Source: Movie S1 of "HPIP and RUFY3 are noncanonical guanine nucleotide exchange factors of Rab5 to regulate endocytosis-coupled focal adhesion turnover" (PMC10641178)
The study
The authors ask whether three proteins, HPIP, RUFY3 and the early endosomal GTPase Rab5, have a role in focal adhesion turnover and migration of human breast cancer cells (MDA-MB231). They use siRNAs against each protein, alone or all together, and compare with a control siRNA.

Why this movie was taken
It is one of five live recordings (Movies S1-S5) used to measure focal adhesion dynamics. Cells on fibronectin-coated plates carry red fluorescent paxillin, which marks focal adhesions (called mCherry-Paxillin in the text, DsRed-Paxillin in the methods and figure legend). Single panel, fluorescence microscope, red channel only. The movie has no individual caption; from the order of conditions it is probably the control siRNA cell, but this is not confirmed. The printed clock runs from 00:00:00 to 01:25:30, read as hours:minutes:seconds, with about 1.5 min between distinct frames; the methods say about 1 h of filming. No scale bar in the frames.

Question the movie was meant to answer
How do individual paxillin-labelled adhesions change in brightness, size and position over time in this cell?

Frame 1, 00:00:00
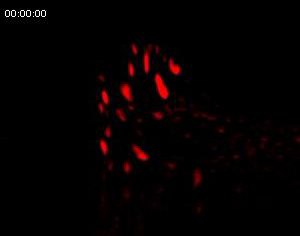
Focal adhesions are the sites where this breast cancer cell grips fibronectin: integrins bind the matrix outside, while paxillin, talin, vinculin and kinases such as FAK link them to contractile actin bundles inside. In other migrating cells, small nascent adhesions form under the protruding edge. Some dissolve within minutes, while others lengthen under myosin tension and are later dismantled, partly through integrin endocytosis. Rab5 on early endosomes is known to promote that disassembly, and the study asks whether HPIP and RUFY3 act with it. This is probably the control cell, so it should show the normal turnover rate.

At time zero the cell already holds a mixed population of adhesions. Several are large, paxillin-rich and elongated, with long axes roughly parallel, as expected if stress fibres pull them along a shared direction. Smaller, dimmer plaques lie among them and along the outer border of the cluster; these could be assembling or coming apart, which one frame cannot tell. Away from the cluster, paxillin appears only as faint puncta, so strong adhesion is concentrated on one side of the cell. That polarity suggests a broad leading region with a weakly attached body or tail behind it, but the membrane is unlabelled and the direction of migration remains a guess.

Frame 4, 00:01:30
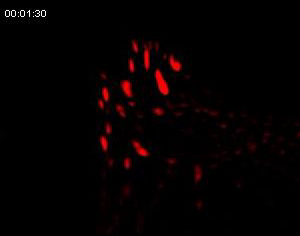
Over these 90 seconds the adhesions hold their grip. Every large paxillin-rich plaque persists with nearly the same length, orientation and brightness. The whole pattern, including the faint puncta of the weakly attached region, shifts together by a similar amount, which points to stage drift rather than adhesions sliding under actomyosin pull. Once that shift is discounted, neighbouring adhesions keep their spacing.

This stability fits mature adhesions. In other cell types, part of the paxillin in a plaque is exchanged within minutes while about 40% stays bound for more than half an hour (PMC6639384). A constant outline can therefore hide replacement of many molecules around a more stable fraction, kept in place by integrin binding and tension.

The only hints of change are among the dimmest structures: faint, short streaks just beyond the outermost adhesions look slightly more distinct. They could be nascent adhesions assembling under a protruding edge, but the difference is close to flicker, so later frames must show whether they grow or vanish.

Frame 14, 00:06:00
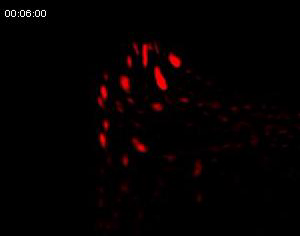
The cell is now remodelling individual adhesions while its main anchors hold. One smaller plaque inside the cluster, behind the outer row, fades steadily from 1:30 to 6:00 until only a dim remnant is left. Its large neighbours stay bright, so bleaching or focus loss is unlikely; paxillin is probably leaving faster than it is replaced as the adhesion disassembles. Microtubule-targeted integrin endocytosis, with Rab5 acting downstream, is one known route, but lower local tension would look similar. The outermost adhesion at the top also thins and dims.

Meanwhile, a faint streak on the side facing the weakly attached body gains paxillin and becomes a compact plaque by 6:00, suggesting assembly or reinforcement. Gain and loss are therefore occurring only a short distance apart, so control is local to each adhesion.

The faint streaks beyond the outer adhesions have not matured, so they remain weak evidence for protrusion. The shared shift continues and still looks mostly like drift.

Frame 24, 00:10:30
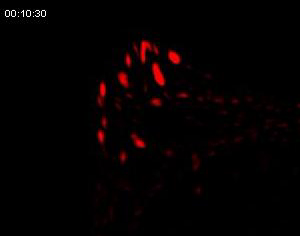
The cell is building adhesion at its outer border, at the top of the cluster. A faint arm beside the long outermost plaque gains paxillin steadily until, by 10:30, the two meet at their outer ends in a hooked shape. The thin streak next to it also brightens, so some faint outer streaks that had not matured by 6:00 are now strengthening. This fits small adhesions recruiting paxillin near the edge, perhaps as actin bundles converging on one site load them with tension; the actin is unseen, and no protrusion can be confirmed.

Nearby, the thin streak on the opposite side of that plaque keeps fading and also shifts inward along its own axis, relative to the larger plaques, as if pulled by actomyosin or losing paxillin at its outer end. The fading interior plaque is now reduced to thin fragments. Along the side border, one adhesion lengthens slightly as the small spot beyond its outer end disappears, by either merging or disassembly. An isolated plaque toward the weakly attached body also dims, though focus or bleaching could contribute there. The largest anchors persist, so turnover remains selective.

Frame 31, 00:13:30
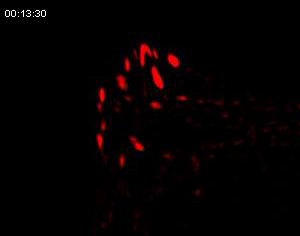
The cell mostly holds its grip over these three minutes, and the new adhesion at the top of the cluster stays in place. The hooked plaque keeps both arms, with the newer arm at least as distinct as before, and the streak beside it persists. This supports real paxillin recruitment rather than flicker, with integrin binding and tension probably stabilising the site. Paxillin dims briefly across much of the cluster midway and then recovers, which fits a focus change rather than coordinated disassembly.

The side border is where change is most likely. Its uppermost adhesion has shifted along its own axis further than its neighbours, beyond the shared drift, while the lower one looks slightly longer. Actomyosin pull could slide such plaques; paxillin loss at one end and gain at the other would look the same. The displacement is small, so this remains tentative. The faint interior fragments and the dim plaque toward the weakly attached body have not recovered, consistent with slow, selective disassembly.

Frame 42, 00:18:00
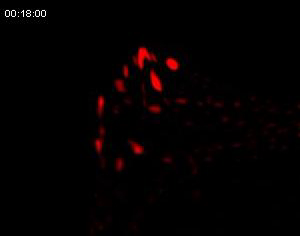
The cell is now redistributing paxillin within its side border and losing it from several mid-sized adhesions. The uppermost side plaque moves along its axis away from the top of the cluster, roughly twice as far as the shared drift, and joins the small spot beyond its end into one longer streak. This strengthens the case for true displacement, by actomyosin-driven sliding or by treadmilling, with paxillin lost at one end and added at the other.

A plaque in the outer row fades steadily, as do several interior ones, while the two-lobed plaque lower in the cluster thins to a tail at one end, suggesting uneven disassembly. The anchors are not all constant either: the largest plaque, just inside the hook, has shortened by about a fifth since the start, whereas the large plaque on the hook's other side, toward the weakly attached body, has not shrunk and the hook has gained paxillin. Bright signals may be saturated, so my earlier use of them to argue against bleaching was too strong.

At the top, the fading streak beside the hooked plaque partly recovers. A faint paxillin line inside the cluster lengthens toward an interior plaque, possibly along an unseen actin bundle.

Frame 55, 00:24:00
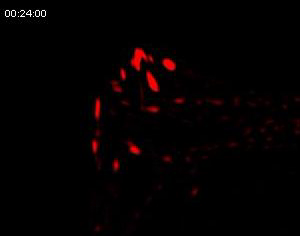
The cell is now dismantling one outer-row adhesion while reinforcing its neighbour at the top of the cluster. The mid-sized plaque that was fading at 18:00 loses paxillin from its middle and breaks into two dim fragments by 22:30. Nearby adhesions stay bright or sharpen, so this is probably local disassembly, through integrin release or endocytosis or a drop in tension.

Beside the hooked plaque, the streak that had faded earlier gains paxillin and fuses with the adjoining arm by 22:30. It had shifted inward toward the arm while it was dim, so the gain could be fresh recruitment under tension, or simply the merging of a sliding adhesion with a paxillin-rich one. The uppermost side plaque also lengthens away from the top, mainly at its far end, while the small spot beyond it stays separate and dims.

Several interior plaques and the two-lobed one look crisper again, so part of the fading I read as disassembly at 18:00 was probably focus. Beside the weakly attached body, an isolated spot gradually brightens, perhaps a new adhesion. The larger isolated plaque that had been dimming near there is no longer detectable by 21:00.

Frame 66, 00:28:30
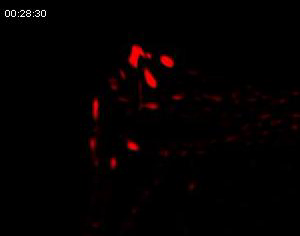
The cell is now dismantling the outer row between the top of the cluster and the side border. The small plaque that was still bright at 24:00 loses paxillin in every frame and ends as a thin streak, while the two fragments beside it keep dimming. The hooked plaque and the interior plaques hold, so bleaching or focus alone does not explain this. Two neighbours failing one after the other suggests that a drop in local tension or integrin release is spreading along this stretch of border.

The fading plaque and the uppermost side plaque also lag the shared drift, shifting away from the top of the cluster relative to their neighbours; sliding or treadmilling would look the same. The two-lobed plaque loses its outward tail and becomes compact, and the lower side adhesion dims while a faint spot gains paxillin at its far end, probably redistribution.

At the top, a small spot joins the hooked plaque's arm. The isolated spot by the weakly attached body has stopped brightening, weakening the new-adhesion reading.

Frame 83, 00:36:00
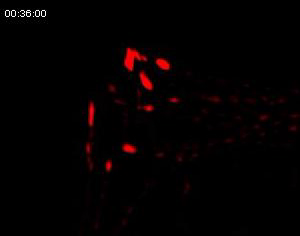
The cell finishes dismantling one outer-row adhesion while its side border is drawn out lengthwise. The thin streak left at 28:30 is barely detectable by 30:00 and gone by 31:30, completing its disassembly. The fragments beside it do not follow: they condense into one dim spot that survives to 36:00. That weakens my idea of release spreading along this border and suggests each site fails at its own pace.

On the side border, the uppermost plaque lengthens away from the top of the cluster, its far end outpacing the shared drift while its near end moves roughly with it. Growth at the far end therefore fits better than whole-plaque sliding, perhaps as tension recruits paxillin there. The lower side plaque narrows and dims as paxillin links it to the spot beyond, probably redistribution.

The two-lobed plaque, now a single compact adhesion, turns so that its long axis points more toward the weakly attached body, as if the pull on it had changed direction. Inside the cluster, the faint paxillin line is weakest around 34:30 and patchy at 36:00 but never lost, so any actin bundle beneath it probably persists. The hooked plaque and other large anchors hold.

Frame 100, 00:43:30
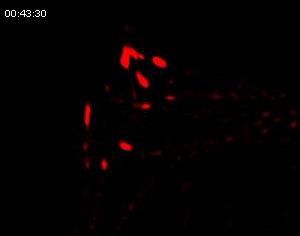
The cell is weakening the lower part of its side border while the top of the cluster stays anchored. The lower side plaque loses roughly two-fifths of its signal and its paxillin bridge to the spot beyond breaks, leaving two separate spots. The far spot barely changes, so the paxillin lost from the plaque is not accounted for there. That argues against the redistribution I proposed; net disassembly fits better. The condensed outer-row spot also shrinks and dims, so its survival was probably only a pause.

The uppermost side plaque now moves away from the top of the cluster at both ends, once the shared drift is discounted, with little change in length. Far-end growth alone no longer explains it: the whole plaque may be sliding under actomyosin pull, or treadmilling.

The hooked plaque's inner arm becomes thicker and more continuous, suggesting further recruitment, while the large plaque just inside the hook shortens again, mainly at its hook-facing end. Inside the cluster, the faint paxillin line strengthens and lengthens toward the top by 40:30, then thins, perhaps following an actin bundle. A very faint spot appears beyond the hooked plaque; it could be a nascent adhesion, but protrusion remains unproven.

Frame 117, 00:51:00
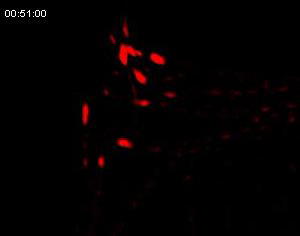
The cell is now building new adhesions beyond the hooked plaque. The very faint spot there gains paxillin from 45:00 onward and becomes a streak by 51:00, while a second site appears beside it and brightens more modestly. Both point back toward the hooked plaque, as expected if integrins bind fresh fibronectin and actin bundles then pull the sites into elongated adhesions. This sustained growth supports the nascent-adhesion reading and is the best evidence so far that the edge is advancing here, although the membrane is unseen.

Along the side border, the upper fragment of the lower plaque is almost gone while the spot beyond it remains, supporting net disassembly. The uppermost plaque shortens slightly, mainly at its end nearer the top once drift is discounted.

The condensed outer-row spot dims and then partly recovers, shifting away from the top relative to its neighbours; it may be sliding or re-forming inward. The hook's own signal falls by roughly a tenth as the new sites grow, and the plaque just inside it keeps shrinking slowly. The large plaque toward the weakly attached body is unchanged, so the loss is local rather than general bleaching.

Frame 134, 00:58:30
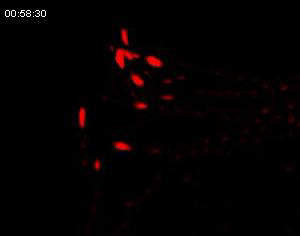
The cell is now stabilising one of its two new outer adhesions and losing the other. The streak beyond the hooked plaque gains paxillin and thickens, mostly from 55:30, while its thin outer tip disappears and it ends closer to the hook than shared drift explains. Myosin tension could be maturing it and pulling it inward, or paxillin could be lost outside and added inside. Its neighbour fades to a faint spot that also lies nearer the hook, so this site probably failed to stabilise. With both retreating, I overstated the edge advance at 51:00: the new sites formed, but continued protrusion is not supported.

The cell also finishes clearing weak border sites. The condensed outer-row spot is lost by 57:00, so its recovery was temporary. On the side border, the last fragment of the lower plaque disappears and the spot beyond it dims to a trace, while the uppermost plaque keeps its length and place.

Inside the cluster, the paxillin line strengthens from 52:30 to 54:00, then weakens and becomes patchy, and its plaque loses its tail, as if load on an actin bundle rose and fell. The plaque just inside the hook turns further toward the direction of the weakly attached body as it shrinks. The other main anchors mostly hold.

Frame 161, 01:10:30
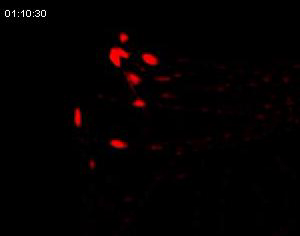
The cell is now shrinking its newest outpost at the top of the cluster. The new adhesion beyond the hooked plaque holds its signal until about 1:06:00, then shortens into a compact spot. After discounting drift, paxillin disappears mainly from its outer end while the end facing the hook barely moves. Its faint neighbour vanishes early in the interval. Loss from the outer tip could mean partial disassembly, perhaps as the edge stalls or retracts, or a change in the direction of pull; the membrane is unseen.

The hooked plaque also becomes more compact, its inner arm losing its tapered tail while the rest thickens. On the side border, the last trace of the lower plaque's site is gone by 1:00:00, leaving only the uppermost one, which loses length at its near end. Just inside that border, a small plaque that had held its paxillin for most of an hour loses roughly half of it.

Inside the cluster, a faint paxillin line links two plaques, flickers, then reappears along the same path and extends toward the hook by 1:10:30, perhaps along a persistent actin bundle. Toward the weakly attached body, one small plaque lengthens while the one beside it dims, so turnover remains local.

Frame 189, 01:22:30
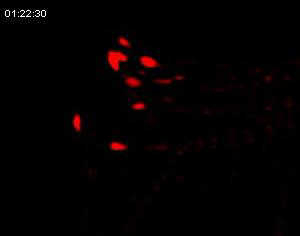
The cell is now rebuilding the adhesion beyond the hooked plaque. The compact spot left at 1:10:30 lengthens again from about 1:16:30, extending obliquely inward, roughly parallel to the large plaque beside the hook. Its total paxillin signal changes little, so the site is being reshaped more than enlarged, perhaps because tension now pulls it in a new direction.

Just inside the side border, the small plaque that was already dimming loses most of its remaining paxillin by 1:18:00 and is barely detectable by 1:21:00, completing a slow disassembly. The uppermost side plaque shifts away from the top beyond the shared drift at both ends with little length change, so sliding or treadmilling fits better than the one-ended loss I described earlier.

Inside the cluster, the paxillin line and the tail pointing toward the hook nearly vanish at 1:19:30, return along the same path at 1:21:00 and are weak again at 1:22:30. This flicker suggests that a lasting actin bundle binds varying amounts of paxillin, although small focus changes could add to it. Toward the weakly attached body, one streak lengthens and the spot at its end brightens while the plaque below dims, so recruitment and loss remain local.

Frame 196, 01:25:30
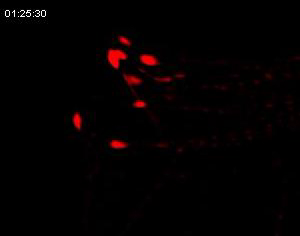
The cell is again loading paxillin along a straight path through the interior of the cluster. By 1:24:00 the plaque nearest the hook shows a tail toward it. By 1:25:30 a thin line runs from near the hook's arm past this plaque to the next one, and faintly beyond. The plaque dims meanwhile, and other structures do not brighten, so a focus gain is unlikely. The line follows the same path as before, which supports an actin bundle that persists while its paxillin comes and goes. In fibroblasts, a small share of paxillin lies along stress fibres and more gathers briefly where a fibre is strained (PMC3749209). Either could contribute here; the actin is unseen.

A second faint thread reaches from the small spot inside the hook toward the streak facing the weakly attached body. The adhesion beyond the hook slims slightly, and the lowest interior streak shortens and dims.

The hook and other main anchors hold to the end, so turnover here is selective and often reversible. The movie alone cannot assign it to Rab5, HPIP or RUFY3.

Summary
Focal adhesions link integrins on fibronectin to contractile actin, and each persists only while paxillin and its partners are recruited as fast as they leave. This cell began with many roughly parallel adhesions on one side and faint puncta elsewhere. By 10:30 it had built a hooked adhesion at the top of the cluster, which grew until about 45:00 and lasted to the end. Meanwhile it thinned out its borders: an outer-row plaque was gone by 31:30, the lower side plaque by about 54:00, the condensed remnant in the outer row by 57:00, and a small plaque just inside the side border was barely detectable by 1:21:00. A new adhesion became visible at 43:30 beyond the hook, was strong from 57:00 to 1:06:00, compact at 1:10:30 and longer again by 1:22:30. The cell therefore ended on fewer, mostly large anchors, with control probably acting at each adhesion. "Holding" anchors also remodelled: the plaque just inside the hook lost about half its length and signal and turned, while the large plaque toward the weakly attached body gained about a third in signal. Membrane, actin and migration direction were not visible.

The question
Partly answered. Individual adhesions differ widely: some fade over tens of minutes (13:30 to 31:30; 57:00 to 1:21:00), some gain paxillin and fuse (0:00 to 10:30; 22:30), one forms anew (43:30 to 57:00), and several persist throughout while changing shape. The uppermost side plaque moves away from the hook relative to its neighbours (0:00, 28:30, 1:25:30), by sliding or treadmilling. Most of the shared movement is common to all plaques step by step, as expected from drift, but there is no fixed reference. Exact rates are not reliable: the brightest plaques are partly saturated, and focus and bleaching affect dim ones. Bleaching cannot explain everything, since some plaques gain signal while others vanish. One cell, probably the control, cannot show what HPIP, RUFY3 or Rab5 does; that needs comparison with the knockdown movies.

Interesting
1. Several persistent adhesions turn. The plaque just inside the hook, the large one on the hook's other side and the formerly two-lobed one rotate by roughly 30 to 55 degrees between 0:00 and 1:25:30, toward the direction of the weakly attached body, while the side plaque stays roughly upright. Contractile force may be reorienting. The turning is clear, its cause a guess. Test with an actin label and traction-force microscopy.

2. The uppermost side plaque travels more than its own length along the border relative to the hook, mostly before 45:00. I am fairly sure of the displacement, not the mechanism. Photoconvert paxillin at one end, alongside fiducial beads: a moving mark suggests sliding, a stationary mark whose signal is lost suggests treadmilling, though exchange may blur this. Low-dose blebbistatin would test tension.

3. A thin paxillin line runs between the hook and the interior plaques. Visible from about 12:00, it waxes and wanes (strong at 40:30, 54:00, 1:01:30 and 1:25:30; weak at 34:30 and 1:19:30) along much the same path. Paxillin may load onto a long-lived stress fibre, perhaps more when it is strained (PMC3749209). Confidence in the line is moderate, in its cause low. Image actin, zyxin and paxillin together while stretching or laser-cutting fibres.

